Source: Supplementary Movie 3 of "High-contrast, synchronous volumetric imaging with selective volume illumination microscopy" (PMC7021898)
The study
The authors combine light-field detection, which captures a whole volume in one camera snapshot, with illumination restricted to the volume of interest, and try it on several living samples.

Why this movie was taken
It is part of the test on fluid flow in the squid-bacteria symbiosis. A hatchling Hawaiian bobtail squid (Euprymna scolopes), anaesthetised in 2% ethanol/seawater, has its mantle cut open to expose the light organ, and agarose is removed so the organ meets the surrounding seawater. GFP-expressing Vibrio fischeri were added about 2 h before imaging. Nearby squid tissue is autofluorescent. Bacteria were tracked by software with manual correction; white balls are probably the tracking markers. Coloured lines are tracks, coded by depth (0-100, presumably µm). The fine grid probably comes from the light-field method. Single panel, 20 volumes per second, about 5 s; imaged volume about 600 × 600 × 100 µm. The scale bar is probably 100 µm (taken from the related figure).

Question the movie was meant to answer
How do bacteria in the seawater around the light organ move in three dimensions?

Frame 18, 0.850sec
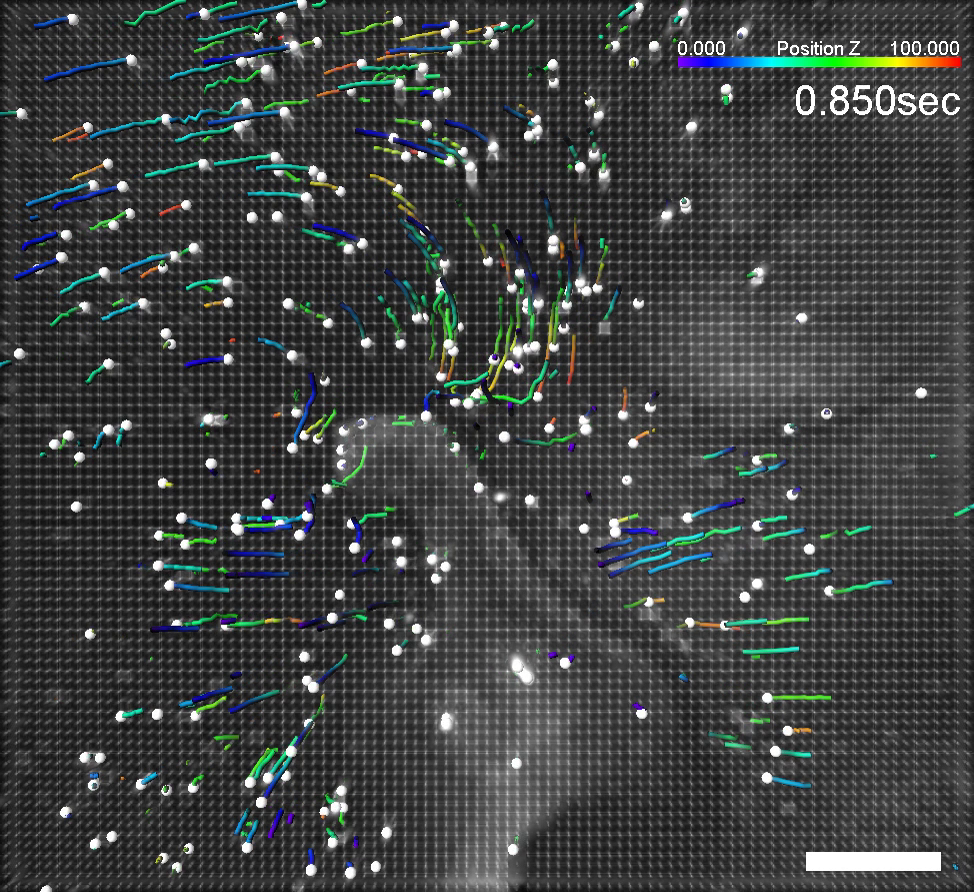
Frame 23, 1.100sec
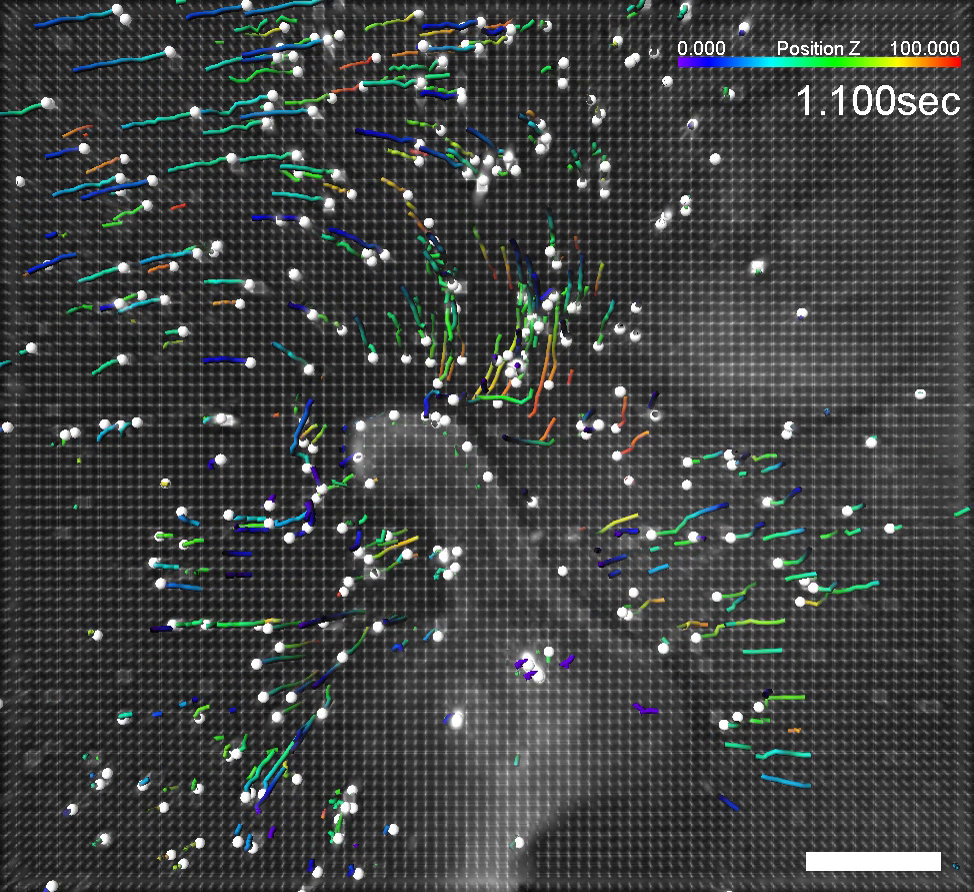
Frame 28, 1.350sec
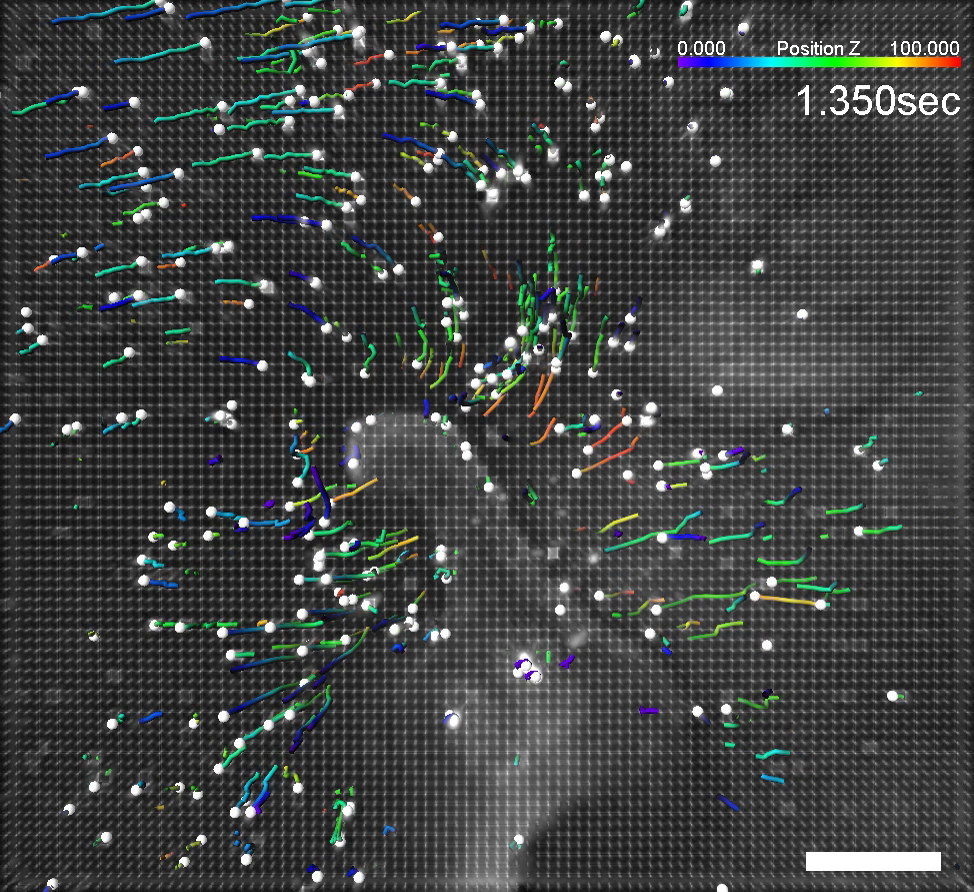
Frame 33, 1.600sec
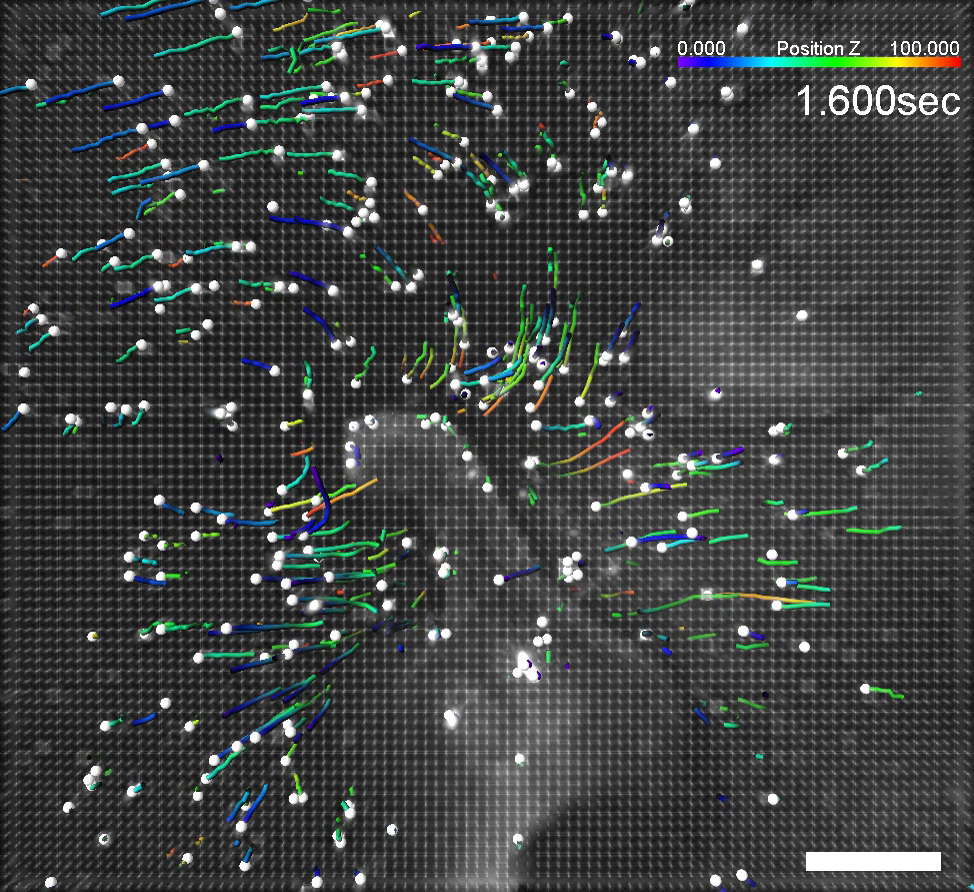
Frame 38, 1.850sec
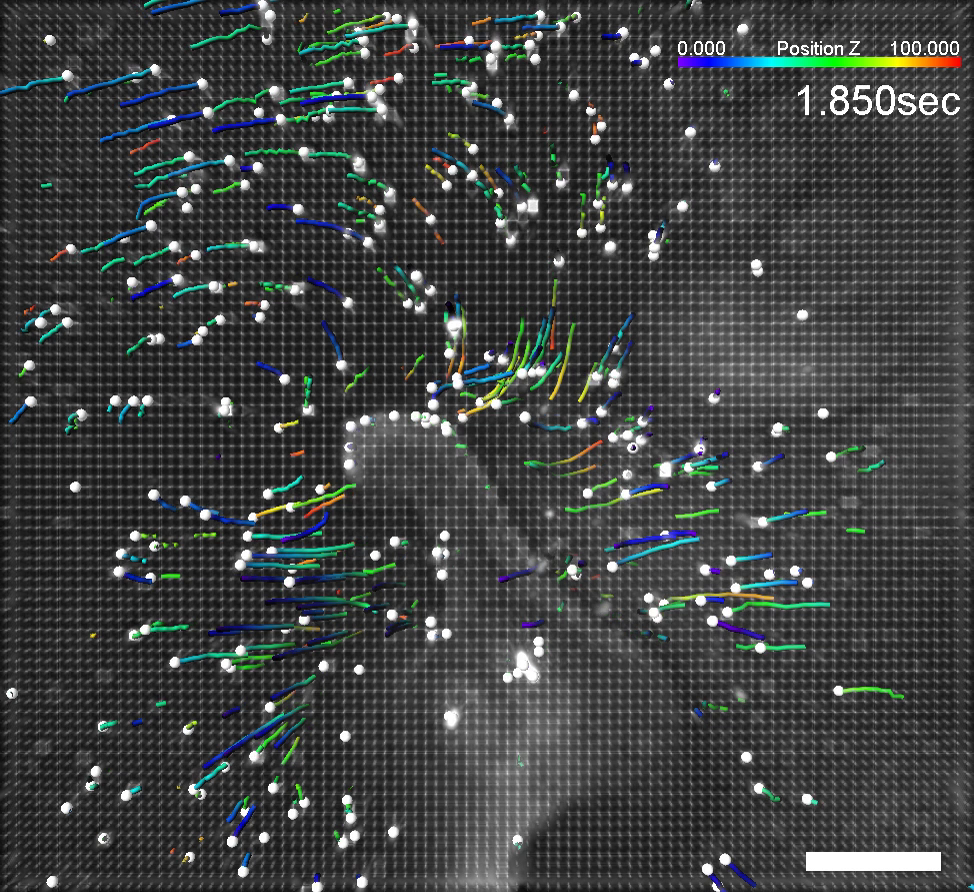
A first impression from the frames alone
Two jerks about 2.2 s apart interrupt the cilia-driven current. At about 0.85-1.05 s and 3.1-3.3 s the tip swings 10-12 µm toward the convex side and the organ body 5-7 µm. Neighbouring tissue shifts in a different direction, which excludes stage drift. Convex inflow nearly stops or briefly reverses, then recovers within about 0.15 s. The background describes an anaesthetised, opened animal and mentions no pulsation. The cause is a guess: weak residual contraction of the mantle, a heart or nearby muscle. If it happens in intact animals, the steady capture current would be gated by a slow body rhythm.

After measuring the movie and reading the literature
Squid's slow body twitch pauses bacterial current
In one opened, anaesthetised baby squid, something in the body jerked the light organ eight times in 15 seconds, and each jerk briefly slowed the nearby current that carries bacteria past it; what caused the jerks was not seen.

The cause of these jerks is untested: no mantle, funnel, heart or cilium is identified in view, and all recordings seem to come from one opened, anaesthetised squid.

The jerks themselves are real. In the main movie a mark on the organ swings about 8-9 µm at 0.85-1.05 s and again at 3.10-3.30 s. Movie 1, apparently the same recording but 15 s long, has eight, 1.65-2.20 s apart, mean 1.94 s. Amplitude grows from stalk (about 4.5 µm) to tip (about 10 µm), as if the organ rocks about its base. Neighbouring tissue moves in another direction and leads slightly in 8 of 8, which excludes stage drift. A separate wide-field recording also shows two jerks, but 4.25 s apart. The jerk repeats; the interval does not.

The current responds. In 8 of 8 jerks far-convex inflow slows by 47-96% and gains a sideways component; concave outflow slows in 8 of 8 and the top arc in 7 of 8. The far upper left stays within sham limits. Three results limit the claim. The window nearest the convex side slows in only 6 of 8 and is noisy. Reversal is not established. After each jerk the far-convex inflow is faster than before, in 8 of 8, so no net loss is shown. 'Interrupt' should read 'briefly slow'.

On the concave side most slowing is fluid carried with the organ. On the far convex side, in the eight-jerk average, slowing starts before the organ's rightward stroke. I infer that another structure also pushes the water; neighbouring walls were not all tracked.

I favour residual ventilation (about 50%). Squid embryos of another species ventilate at 31.7 per minute in 2% ethanol, against 31 in Movie 1, but the wide-field interval does not fit and the match may be chance. Heartbeat (about 25%) remains possible; I did not obtain a heart rate at this dose. Gut, ink-sac or funnel muscle is the third option (about 20%).

The source paper does not mention the motion in the passages read, and Fig. 3c and Supplementary Fig. 6 merge all times. The nearest paper, PMC9632347, already reasons that respiration and appendage movement perturb these streamlines. What is left as new is a measured waveform and flow response in one preparation, and a caution that time-merged flow maps hide it.

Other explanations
1. Heartbeat (systemic or branchial), about 25%. For: 7 intervals with CV about 10%, and the beat persists through a slow 7-8.5 s body excursion. Against: the 4.25 s wide-field gap; embryo baseline 72-79/min in Loligo, though that paper says ethanol lowers it and I did not obtain its value at 2%, so this test is missing; the water pulse.
2. Hindgut/ink-sac, funnel-retractor or other visceral muscle, about 20%. For: the light organ lies on ink sac and hindgut (established knowledge), and motion grows from stalk to tip. Against: upper-right tissue moves at the same moments in 8/8.
3. Stage or mechanical disturbance, about 4%. Against: tissues move in different directions; far upper-left flow stays within the sham range; stereotyped repeats.
4. Processing or tracking artefact, <1%. Raw Movie 1 shows it.

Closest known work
Nearest: PMC9632347 (opened, passages read), E. scolopes 2022. Same: says ventilation brings in seawater and that streamlines at the organ are perturbed by spontaneous movements of the ciliated appendages and by bulk transport from respiration. Differs: stated as reasoning, with no time course, amplitude or rate in the passages read. What is left as new: a measured waveform, rate and flow response in one preparation.
PMC9641376 (opened, passages read): Loligo vulgaris embryos, ventilation 31.7/min in 2% ethanol. Same anaesthetic and similar rate; different species, no light organ or flow.
PMC9953149 (opened, passages read): E. berryi anaesthesia; no comparable rate in those passages.
PMC5216023 (opened, passages read): hemocytes in appendage sinuses; no heart-driven motion mentioned there.
PMC5594677 (guessed id for Nawroth et al. 2017): not in the open collection, so the main earlier flow study is unchecked.

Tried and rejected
Stage drift (tissues move differently). Duplicate frames as cause. Two isolated jerks (8 in Movie 1). Fixed rhythm (wide-field gap of 4.25 s). Entrainment by the moving organ as the whole explanation: fits most of the concave slowing, not the far convex timing. Reversal of inflow: not established. Net loss of inflow: not shown. Single-jerk flow in the near-convex window: too noisy. Not measured: out-of-plane motion, cilia, per-jerk timing of flow against tissue, flow in wide-field.

